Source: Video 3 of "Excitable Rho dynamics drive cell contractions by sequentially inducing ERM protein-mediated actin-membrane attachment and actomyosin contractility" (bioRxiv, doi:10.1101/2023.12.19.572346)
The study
The authors film single human endothelial cells (HT-HUVEC, hTERT-immortalized umbilical vein cells) plated sparsely on collagen without directional cues. The cells move randomly, and their edges protrude and retract over minutes. The study uses fluorescent reporters to relate the activity of Rho-family GTPases (Rac, Cdc42, Rho) and of cytoskeletal proteins to edge movement.

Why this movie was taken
It is one of a set showing one activity probe each in untreated, randomly moving cells. The cell stably expresses RaichuEV-Cdc42, a FRET probe for Cdc42 activity. Left panel (grey): probe localization. Right panel (colour): activity, the FRET/CFP ratio inside the segmented cell mask, scaled 0.7 to 1.3; no colour key is shown, but blue is presumably low and yellow high. Parts of other cells may enter the field. Widefield fluorescence, one frame every 25 s; the printed clock runs from 0 to 62 min. Scale bar 20 µm.

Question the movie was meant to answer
Where in the cell is Cdc42 activity high or low over time, and how, if at all, does it relate to local movements of the cell edge?

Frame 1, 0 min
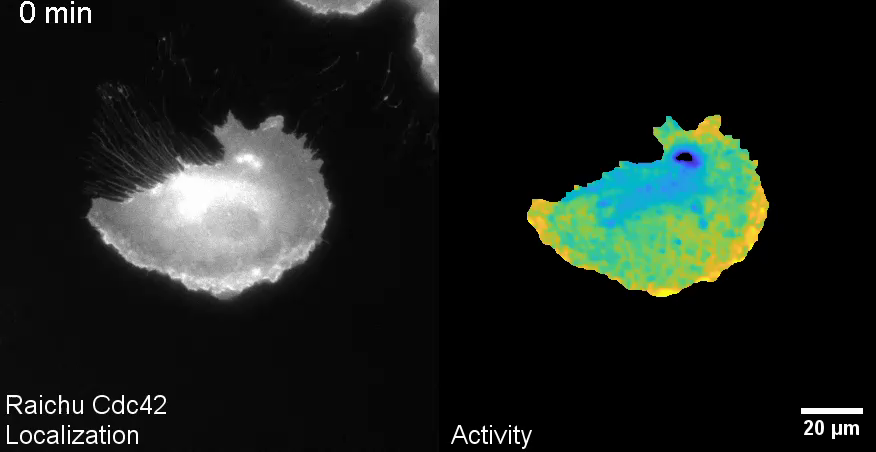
This is a single endothelial cell crawling on collagen with no cue to tell it where its front should be. Cdc42 cycles between GDP- and GTP-bound states, switched on by GEFs and off by GAPs. In other work, active Cdc42 engages effectors such as N-WASP, PAK and formins, which promote Arp2/3-driven branched actin, filopodia and polarity, while Rho and myosin drive contraction. The Raichu probe joins Cdc42 to an effector's binding domain, so a higher FRET ratio reports a local GEF-GAP balance favouring the active state. The movie asks whether that balance follows the edge as it advances and withdraws.

The cell already looks polarised. Its broad, convex margin carries a probe-rich, ruffled rim, whereas the opposite concave margin trails a fan of retraction fibres, adhesive tethers left where the cell recently withdrew. Cdc42 activity is highest in a narrow, patchy band along the convex margin and at the two lateral ends, intermediate across the lamella, and lowest from the perinuclear region to the concave rear. That low zone overlaps the brightest probe, probably thick cytoplasm and endomembranes including Golgi, so abundance does not explain high activity; the extreme minimum around one very bright internal spot may be a ratio artefact. One frame cannot show whether the active margin is advancing.

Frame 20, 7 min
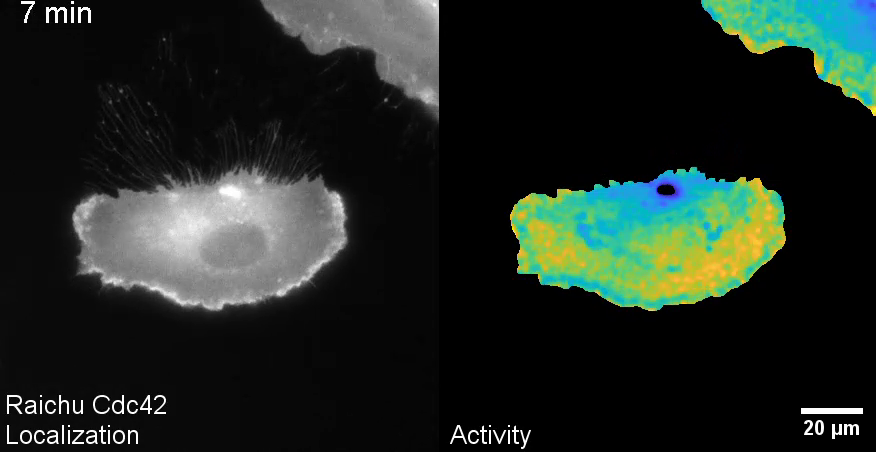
The cell is consolidating a front and a rear: it pulls in the lobe at one end of its concave margin while its convex front and both lateral ends advance, by about 4-5 µm at most places and up to 12 µm along one flank. The lobe collapses mostly within the first 4 min, leaving a second fan of retraction fibres and a straighter rear. One of its tips loses Cdc42 activity over about the first minute before that tip moves, while the other dims as it withdraws, so falling activation can come first here. Probably Rho-myosin contraction then draws the rear in.

At the front, Cdc42 activity along the rim dips over the first 3-5 min, then builds as a zone several micrometres deep behind the rim on one side, and recovers in the opposite end as it widens into a blunt, ruffled protrusion. The coupling is not exact: one front flank advances steadily, about 8 µm at roughly 1 µm/min, while its rim activity declines below that of the lamella behind. Stalling cannot explain this; probably Cdc42 is less active in the ruffling edge, or thick, mobile ruffles distort the ratio. A neighbouring cell advancing into view carries high activity along much of its leading rim, supporting a link to protrusion.

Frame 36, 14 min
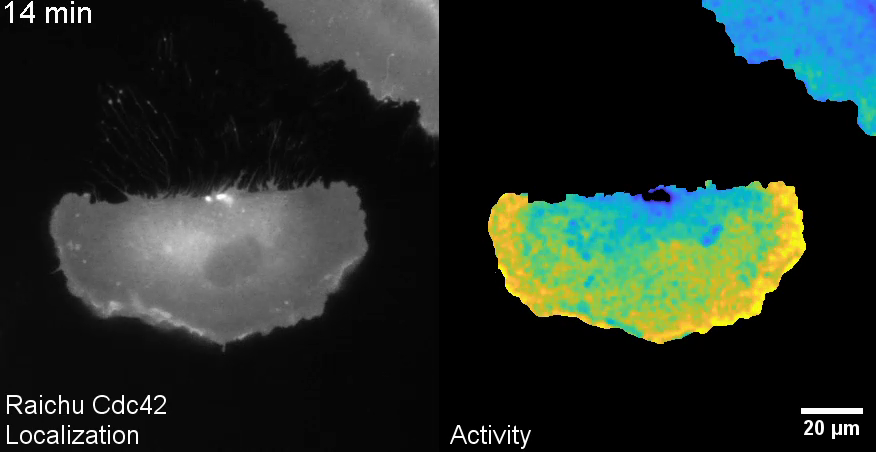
The cell has moved from ruffling to broad spreading: both lateral ends extend about 7-8 µm and the convex front pushes out a blunt point roughly 11 µm, while the rear draws in only a few micrometres and straightens. Cdc42 activity rises first at the ends, around 9-11 min, then along the central front at 12-13 min as that sector pushes out, finally forming an almost continuous band. The order of activation and advance is too close to call.

The probe-rich ruffles flatten where the edge advances smoothly, and activity there rises. The low patches that remain coincide with the last ruffled stretch of one front flank. Folded membrane probably adds thickness without productive extension, though it may also distort the ratio.

The neighbour is a useful exception: its activity falls throughout the visible region despite net advance, as its margin loses ruffles and turns jagged. This could reflect declining Cdc42 activation ahead of a stall, but protrusion and high activity are not strictly coupled.

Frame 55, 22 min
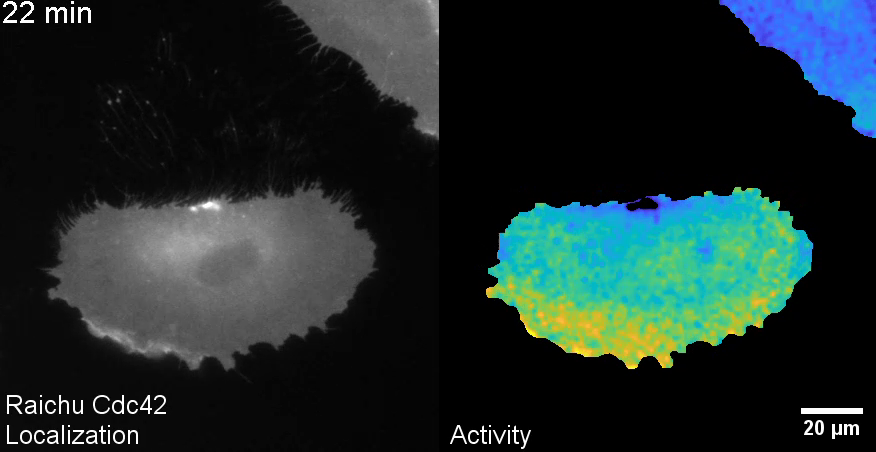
The cell is losing breadth of protrusion: Cdc42 activity peaks as a continuous convex band around 15-17 min, then falls sector by sector. One lateral end drops by 19 min as its rear corner withdraws onto short retraction fibres. The opposite end stays active while extending until about 19 min, then dims as it stalls. The central front still gains roughly 8 µm, and activity remains highest there and along the adjoining flank. The other front flank becomes scalloped by 17 min, minutes before its activity falls, so deactivation need not come first. Probably adhesions pin the spikes while the membrane between them slackens or is pulled back by contraction.

The neighbour shows the reverse order: the fall noted earlier preceded withdrawal, which now leaves a smooth, concave edge with long retraction fibres. The broader interior decline could include some bleaching, but not the local pattern.

The remaining ruffle now coincides with high activity, so ruffling alone does not explain the earlier low patches.

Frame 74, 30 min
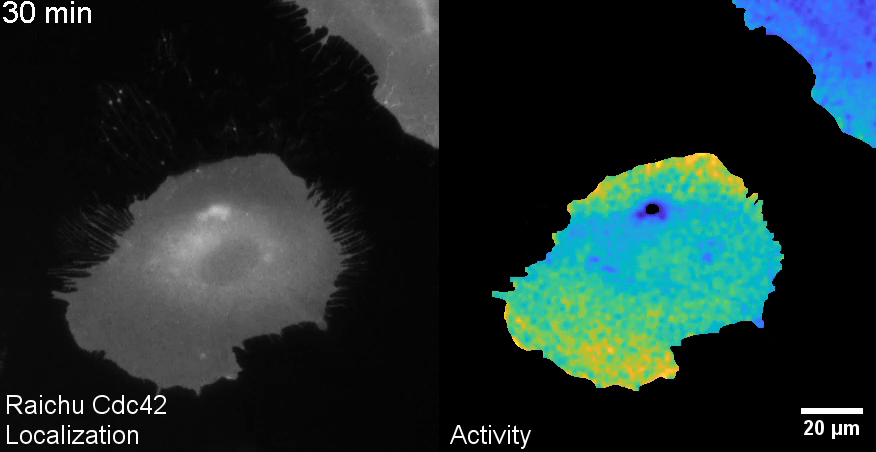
The cell is losing its single front-rear axis and building a second front on its former rear. Small lobes bud from this margin from about 23-24 min. The first grows outward along a surviving retraction fibre that extends from its apex, others fill in alongside, and by 29 min they have fused into a smooth lamella that has advanced roughly 13 µm. Cdc42 activity was lowest along this margin and does not rise clearly before it moves. It then increases within the lobes but not in the cytoplasm just behind, and is highest around 28-29 min, several minutes after the first lobe appears. Activation may therefore reinforce nascent protrusions through actin feedback rather than prepattern them. The bright internal spot, which lay against the old rear edge, barely moves as the edge passes it, so this is true extension.

The original front narrows to one active lobe, which dims around 26 min, then recovers as its ruffle flattens and it gains up to about 10 µm. Both lateral ends withdraw onto retraction fibres, by about 10 and 14 µm; activity there is mostly intermediate to low, and a trailing tip dims by 29 min. Competing protrusions probably pull on these flanks, with contraction. The neighbour keeps withdrawing along part of its edge, but from about 27 min another stretch advances roughly 5 µm, with a slight rise in activity.

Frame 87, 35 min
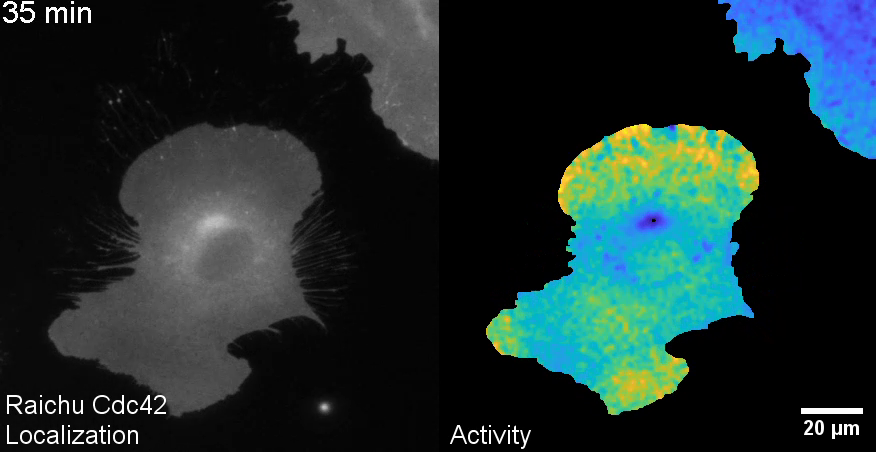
The cell is now pulling itself two ways: the new front on its former rear has won breadth, the original front persists in fragments, and the flanks are drawn into a waist. The new lamella advances about 9 µm and fans out sideways, by up to 13 µm on one side. Its high Cdc42 activity, a rim band at first, extends by 33-34 min through most of the lamella but stops short of the perinuclear zone, so activation tracks the newly extended region, perhaps through membrane-bound GEFs and actin feedback.

The original front's near-continuous band breaks up after 32 min into two foci, each in a lobe that gains roughly 6-8 µm; the margin between them dims as its advance stops.

One flank withdraws about 15 µm, fastest around 32-33 min, leaving long retraction fibres. Its activity was already low and falls slightly further afterwards, probably while Rho-myosin contraction draws it in.

The neighbour's advance spreads: it pushes out a new lobe by about 10 µm with activity above its interior, though still modest, and another stretch of its margin gains 4-5 µm.

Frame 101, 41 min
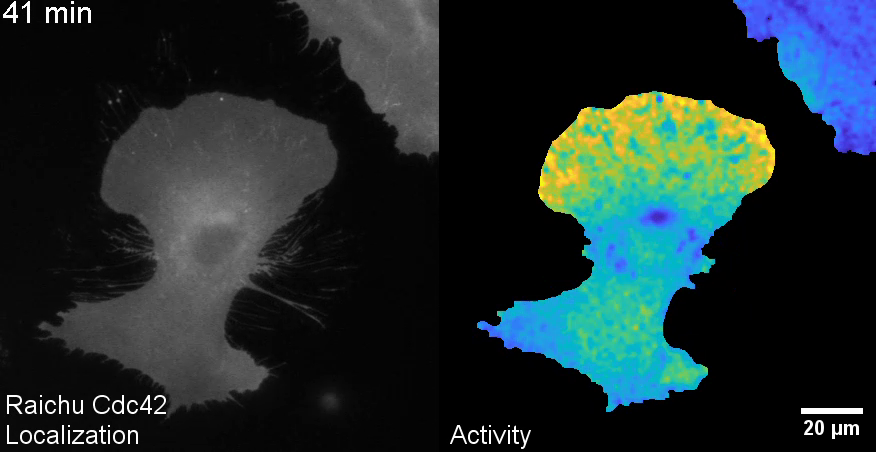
The cell is settling the contest: the new front on its former rear wins, and the original front is being demoted to a tail. The winning lamella advances about 11 µm and fans out by roughly 5 µm on each side. Cdc42 activity strengthens and deepens with it, filling most of the lamella though with low patches, and still stops short of the nucleus, which shifts several micrometres the same way.

The two foci of the original front shut down one after the other. One shrinks to the lobe's narrowing tip by 37-38 min and is gone by about 40, while that tip is still near full extension; the other retreats to a corner that is still extending sideways and dims only at 41. The margin between turns jagged and low in activity while withdrawing just a few micrometres, so here deactivation precedes any large retraction. Competition for limited Cdc42 activators or actin, or membrane tension, could explain this.

The waist narrows by about a third, from roughly 50 to 32 µm, as one flank collapses mostly at 37-40 min, leaving a thin tether, probably through Rho-myosin contraction. The neighbour's new lobe stalls, dims and slips back about 7 µm onto retraction fibres, while the margin beside it gains 6-7 µm at only modest activity.

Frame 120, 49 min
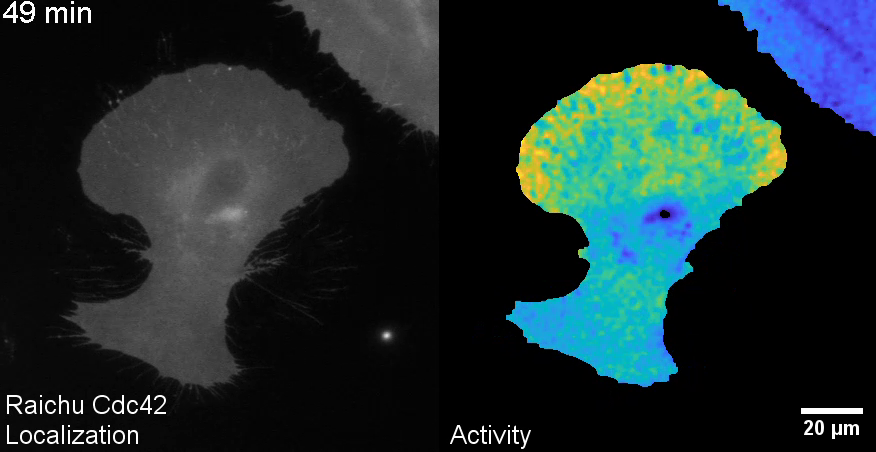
The cell is resolving into one axis, with its former rear leading and its original front now a true tail. The winning front advances steadily by about 9 µm and widens, mostly on one side, yet Cdc42 activity declines across the lamella's interior and by 49 min is strongest along the rim and lateral ends. A deep active zone is therefore not needed to sustain advance; perhaps GAPs act in older lamella while GEFs stay near the edge.

The tail's last active corner dims by 42 min but withdraws about 10 µm mostly after 44 min, so deactivation precedes retraction here. The rest of the tail, already low, draws in about 8 µm.

The nucleus moves nearly 20 µm frontward, mostly between about 42 and 48 min, sliding past the nearly stationary bright perinuclear structure, possibly Golgi. For a few minutes it shows on both sides of that structure, so it probably squeezes over or under it, and the structure ends up behind it as it was with the original front. Actomyosin or microtubule motors probably move the nucleus, so this organelle order trails the switch of front.

The neighbour's modestly active margin fades as it stalls, and one low-activity corner withdraws about 9 µm.

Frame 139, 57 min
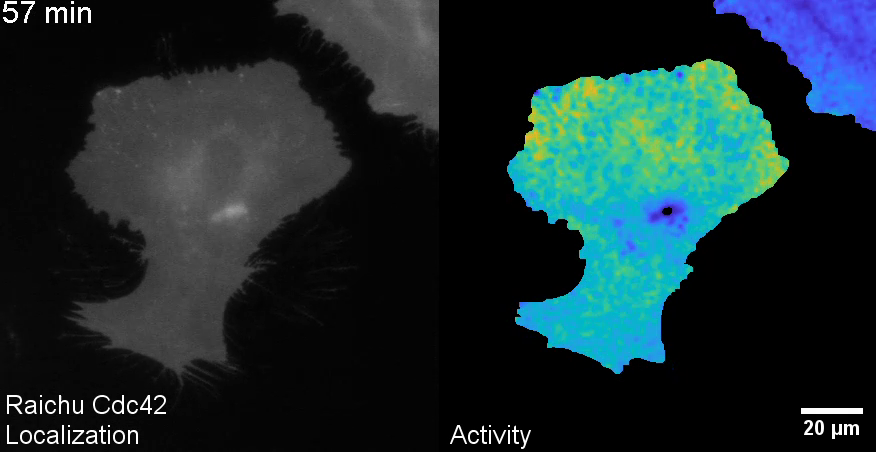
The new front is stalling and breaking into separate corners, as the original front did before it. The continuous rim of Cdc42 activity fragments from the centre: the central margin dims by about 52 min while stationary, then turns scalloped and slips back some 3 µm onto short retraction fibres. Here deactivation accompanies the stall and precedes withdrawal.

Activity persists toward the shoulders. One concentrates it into a focus around 53 min and pushes out a blunt corner roughly 6 µm by 54, then dims as it halts. The other shoulder extends several micrometres with patchier activity, while the lateral end below it dims from about 54 min, turning jagged as its rear lobe withdraws. Contraction between pinned adhesions, or loss of Rac-driven branched actin, could explain the straight, spiky edges.

The tail, already low, draws in only about 4 µm and stays attached, perhaps holding the cell back. The nucleus barely moves. The neighbour remains low as parts of its edge withdraw.

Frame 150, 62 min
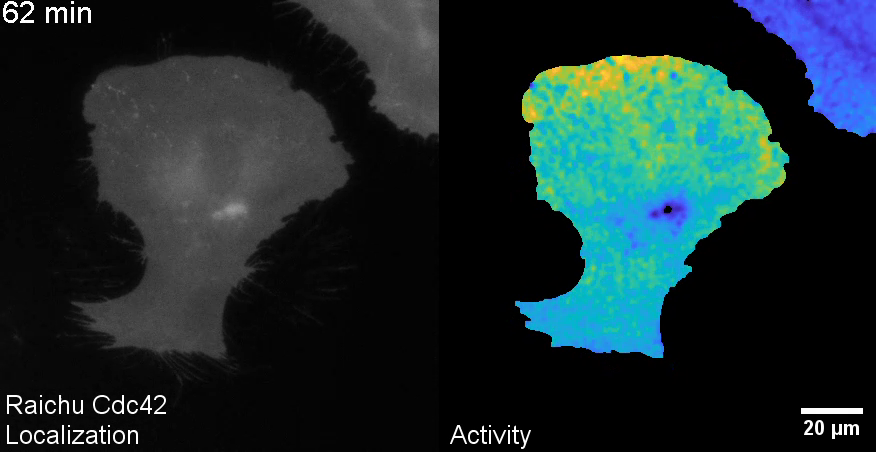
The cell rescues its stalling front rather than choosing a new one. Cdc42 activity rises at one front shoulder by 58 min as its spiky edge smooths, then spreads sideways into the central margin. There, small lobes fill the gaps between retraction fibres at 59-60 min and fuse by 61 into a smooth convex edge about 6 µm further forward. Along parts of this central margin activity climbs modestly for 1-3 min while the edge is still stationary, then rises further as it advances, peaking at 62. Cdc42 activation could thus help prime this readvance and then be reinforced by actin feedback, perhaps through recruited GEFs.

Activation is selective: the opposite front corner dims by 59-60 min and then rounds back several micrometres, while the low-activity lateral corner below the revived shoulder withdraws about 8 µm, probably under actomyosin tension. The far lateral end keeps an active patch without clear net advance. The tail, still low, draws in about 4 µm.

Overall, high Cdc42 activity usually marks edges that are extending or have just extended, and low activity marks withdrawing ones, but their order varies. The low-activity neighbour continues withdrawing along much of its edge, though one stretch advances 4-5 µm.

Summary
Cdc42 in this endothelial cell is switched on by GEFs and off by GAPs. In other work, active Cdc42 promotes actin assembly and polarity, while Rho-myosin drives contraction. Here, Cdc42 activity first lined the convex front, opposite a low-activity concave rear. It became a nearly continuous front band by 14-17 min as the cell spread, then broke up sector by sector. From 23-24 min the former rear budded lobes that fused into a new front, and activity rose within them. By 35 min two fronts competed across a narrowing waist. The new one won: the original front's last active foci went dark by about 42 min, and that end became a low-activity tail that withdrew slowly. The nucleus moved frontward at about 42-48 min. The new front stalled from about 52 min as its central rim dimmed, then revived at 58-62 min, starting from one shoulder. Probably myosin contraction drew in the flanks and tail, although the movie reports neither Rho nor myosin.

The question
Largely answered for location, partly for timing. Cdc42 activity is usually highest in a band along edges that are extending or have just extended, sometimes filling the lamella, and low around the nucleus and along withdrawing edges. Estimated from the displayed ratio, about 83% of highly active edge stretches were advancing and 8% withdrawing. The same analysis gives the opposite sign in the companion RhoB movie, so edge geometry alone does not create the pattern. The reversal is the strongest single event: the rear, low at 14 min, is an active, advancing front at 35 min, while the original front is low by 49 min. On average, changes in activity follow changes in edge speed by about 25 s, one frame, and activity outlasts the movement, which fits reinforcement better than initiation. Coupling is loose: a ruffled flank advanced about 8 µm while its rim dimmed, the neighbour advances at modest activity, and some active edges stall. Individual events vary: activity follows the first lobes at 23-29 min, rises slightly before the 59 min readvance, and often falls before retraction. One cell cannot establish causality.

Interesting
1. New protrusions twice arose as lobes among retraction fibres and then fused (23-29 and 59-61 min), the first of them growing along a surviving fibre. Old adhesive tethers may guide reprotrusion. The pattern is clear, the role uncertain. Film paxillin and Arp2/3 here, and cut fibres by laser.

2. The original front lost Cdc42 activity while the opposite front strengthened (35-42 min), often before large retraction. The fronts may compete for activators or actin, or communicate through membrane tension. The sequence is fairly clear, the mechanism a guess. Activate Cdc42 or Rac optogenetically at one end and watch the other, with a tension probe.

3. A bright perinuclear structure lay against the old rear, and the new front formed beside it; only later (about 42-48 min) did the nucleus slide past, leaving it behind. If this is Golgi, its position could have favoured the new front, or the closeness could be chance. In RPE1 cells protrusion is sustained ahead of the Golgi and local Cdc42 activation reorients the nucleus-Golgi axis, though that axis did not predict direction (PMC8963884); here the nucleus ended up leading. The movement is clear, the identity uncertain. Label Golgi and centrosome, and inhibit myosin or microtubule motors.

